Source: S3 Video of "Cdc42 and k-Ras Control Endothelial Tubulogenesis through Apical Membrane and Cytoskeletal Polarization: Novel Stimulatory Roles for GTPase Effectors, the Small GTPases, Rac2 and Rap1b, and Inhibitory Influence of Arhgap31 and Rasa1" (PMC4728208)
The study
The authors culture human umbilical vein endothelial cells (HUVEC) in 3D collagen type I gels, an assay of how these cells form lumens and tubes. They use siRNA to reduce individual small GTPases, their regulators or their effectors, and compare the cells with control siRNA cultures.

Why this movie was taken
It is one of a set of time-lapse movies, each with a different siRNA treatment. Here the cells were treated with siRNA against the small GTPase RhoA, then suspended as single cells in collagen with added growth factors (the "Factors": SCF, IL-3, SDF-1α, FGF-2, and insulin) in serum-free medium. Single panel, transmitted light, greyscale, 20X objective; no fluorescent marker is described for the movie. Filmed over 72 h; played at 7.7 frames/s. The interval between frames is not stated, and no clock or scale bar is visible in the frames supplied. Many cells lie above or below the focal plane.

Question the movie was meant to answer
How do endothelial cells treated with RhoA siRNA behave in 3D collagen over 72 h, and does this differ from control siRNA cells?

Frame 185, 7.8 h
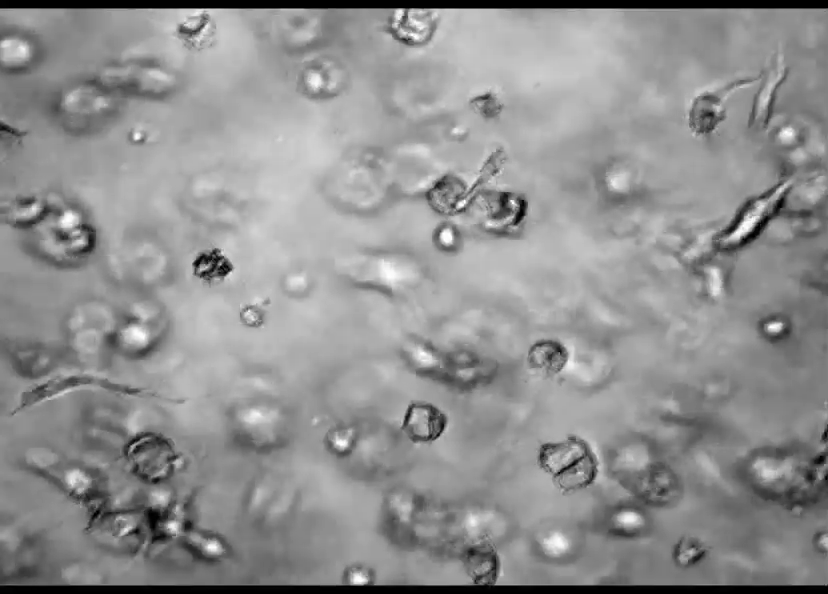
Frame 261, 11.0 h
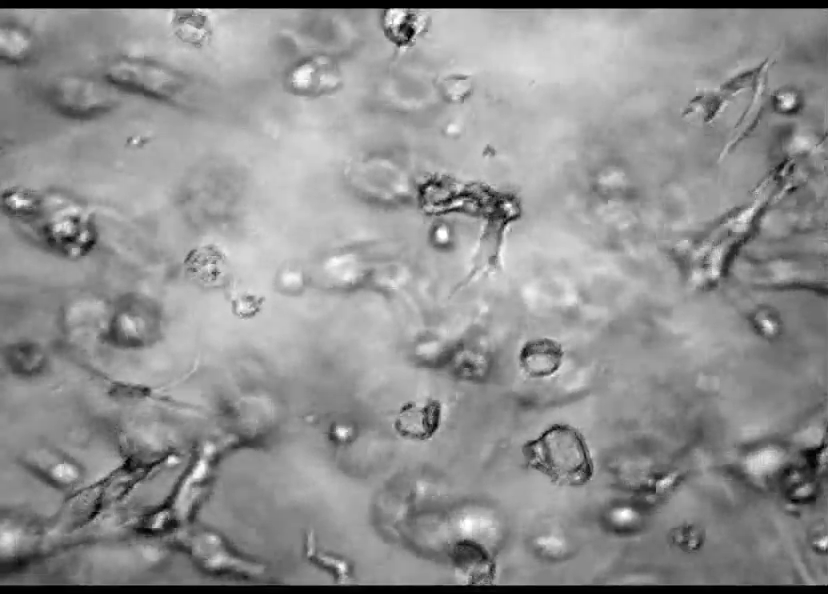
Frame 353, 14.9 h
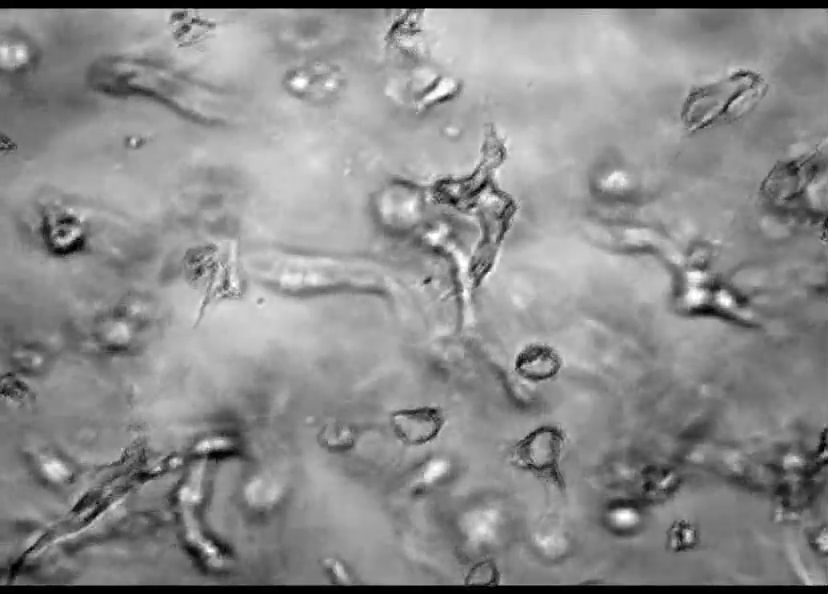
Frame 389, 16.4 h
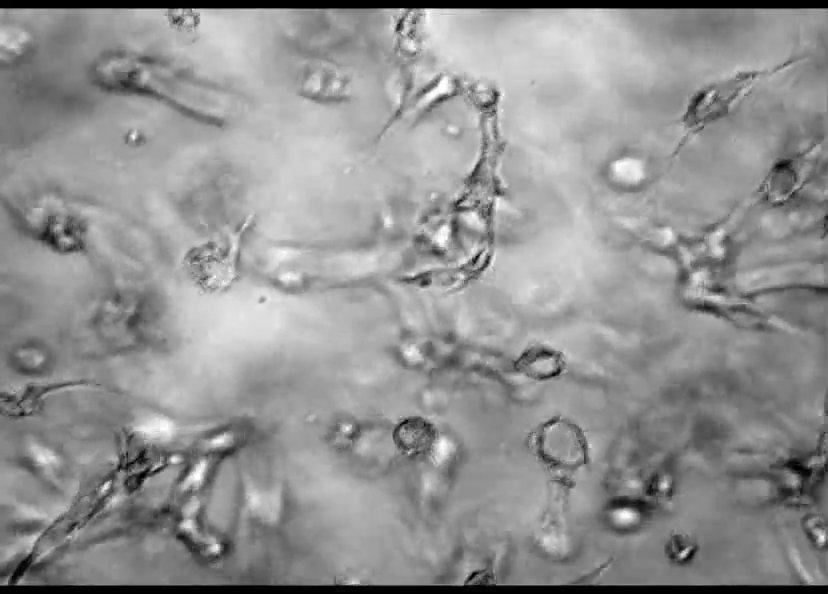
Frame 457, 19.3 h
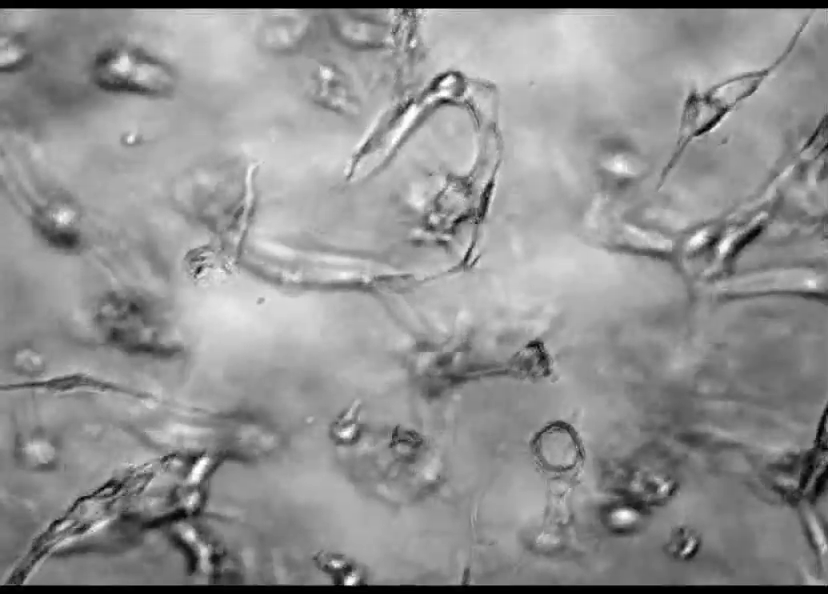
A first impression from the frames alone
The same matrix corridor appears to be used three times, the last about 40 h after it was vacated. Frames: a long cell lies along this line at 6.2-8.2 h. A thin strand follows nearly the same line at about 16.4-21.6 h and is lost by 22.6 h. A new strand enters along almost the same height and direction at 63.8-65.8 h. Established: MT1-MMP can cut tunnels in collagen that later cells move through without further proteolysis. Inference: the early cells may have left a tunnel or aligned collagen that kept guiding cells long after it emptied.

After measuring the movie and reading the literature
A cell process retraced a vacated curved path
In one gel of human vessel-lining cells, a second process lay along almost the same curved line that another cell had left about 5 to 7 hours before, while a third, about 40 hours later, shared only part of it; whether the gel guided either was not tested.

What is missing comes first. No test of cause was possible: the movie has no collagen signal, depth or cell label, and MT1-MMP was not blocked. A random-strand null for the overlap could have been run and was not. The finding is therefore a seen coincidence of paths with an untested explanation.

Of the two claimed reuses, one holds. A long cell enters from the left at about 5-8.6 h along a shallow arc, and its front forks. The path is clear for about 7 h at the left and 5 h further right. From about 15.8 h a process from another position at the left edge points up-right, turns onto the arc, and follows its crest, bend and lower fork before retracting by 22 h. Traces agree within a few pixels; static particles disagree by up to 5 px on drift, and a cruder estimator gave 5 px mean error with shape correlation 0.44.

The second, at 62.5-67.5 h, matches for 130 px only. The cell ends on an upright tube and the arm beyond lies above the earlier line. A tip had also crossed the left end at 36-42 h. An independent approach is simpler, and 40 h memory gets about 10%.

I asked whether vacated sites are retaken at the same angle more often than parallel fresh sites. After a 4 h gap the ratio was 4.3 in S3 and 3.6-11.9 in 5 of 5 other movies, controls included. This does not establish re-entry. Of two clusters checked by eye, none was another cell entering: one was regrowth of the same tube, the other probably a detection gap. At 12 h the interval included 1 in 2 of 4 movies, or in 1 of 3 with the stricter rule. One of three cross-movie controls fell below 1 (0.55). The corridor scored lower than the rest of S3.

I give about 50% to a trace in the gel, made by the first cell or already there, for this one pair. A thin remnant (20%) and shared geometry (30%) remain. The idea is known: the source text describes guidance tunnels as conduits, and the nearest paper I opened says cells remodel within them without MT1-MMP. Only Fig 1 was opened. What is left is one timed example. Collagen reflection imaging with labelled cells would decide the cause.

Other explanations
1. A thin or defocused remnant of A persisted and B extended along it: about 20% for A-B. None seen in the kymograph, but resolution is limited.
2. Chance or shared geometry (same entry edge, same neighbours): about 30% for A-B, since no random-strand null was run; about 75% for C, which ends on the upright tube and lies 10-20 px above B's line beyond it.
3. Pre-existing collagen fibre rather than one made by A: inside the 50% reading, not separable here.
4. Drift or display artefact: unlikely for the existence of three uses (distinct cells seen); it does limit the precision. Detection gaps and regrowth do affect the movie-wide score.
5. RhoA-specific effect: no evidence; the score is also raised in 2 of 2 control movies.

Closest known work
Nearest opened: PMC9441561 (passages), a review: once MT1-MMP-made guidance tunnels exist, endothelial cells and tubes migrate and remodel without MT1-MMP. Same cells and gel, same idea. What is left here is one timed example of a retraced path after 5-7 h, cause untested.
PMC6863948 (opened, passages): empty vessel sleeves in rat cornea not reused after 30 days; it cites reuse in tumours after 7 days of treatment. Same question in vivo; different tissue and timescale.
PMC2756128 (id recalled as Stratman 2009; tried, not open): not read.
PMC3738846, PMC10980809 and PMC9110550: seen in search only; matrix-guided or microtrack migration.

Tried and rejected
Visible dark track between uses: none. Cruder midline estimator: weaker agreement, reported, jumped to neighbours. One corridor for all three uses: rejected beyond x=130 for C. RhoA specificity: no support. Movie-wide score as proof of re-entry: withdrawn; the S1 cluster is one tube retracting and regrowing on a turned line, the S6 cluster probably a detection gap in a persisting cell. Jump at 65 h: tracker failure.

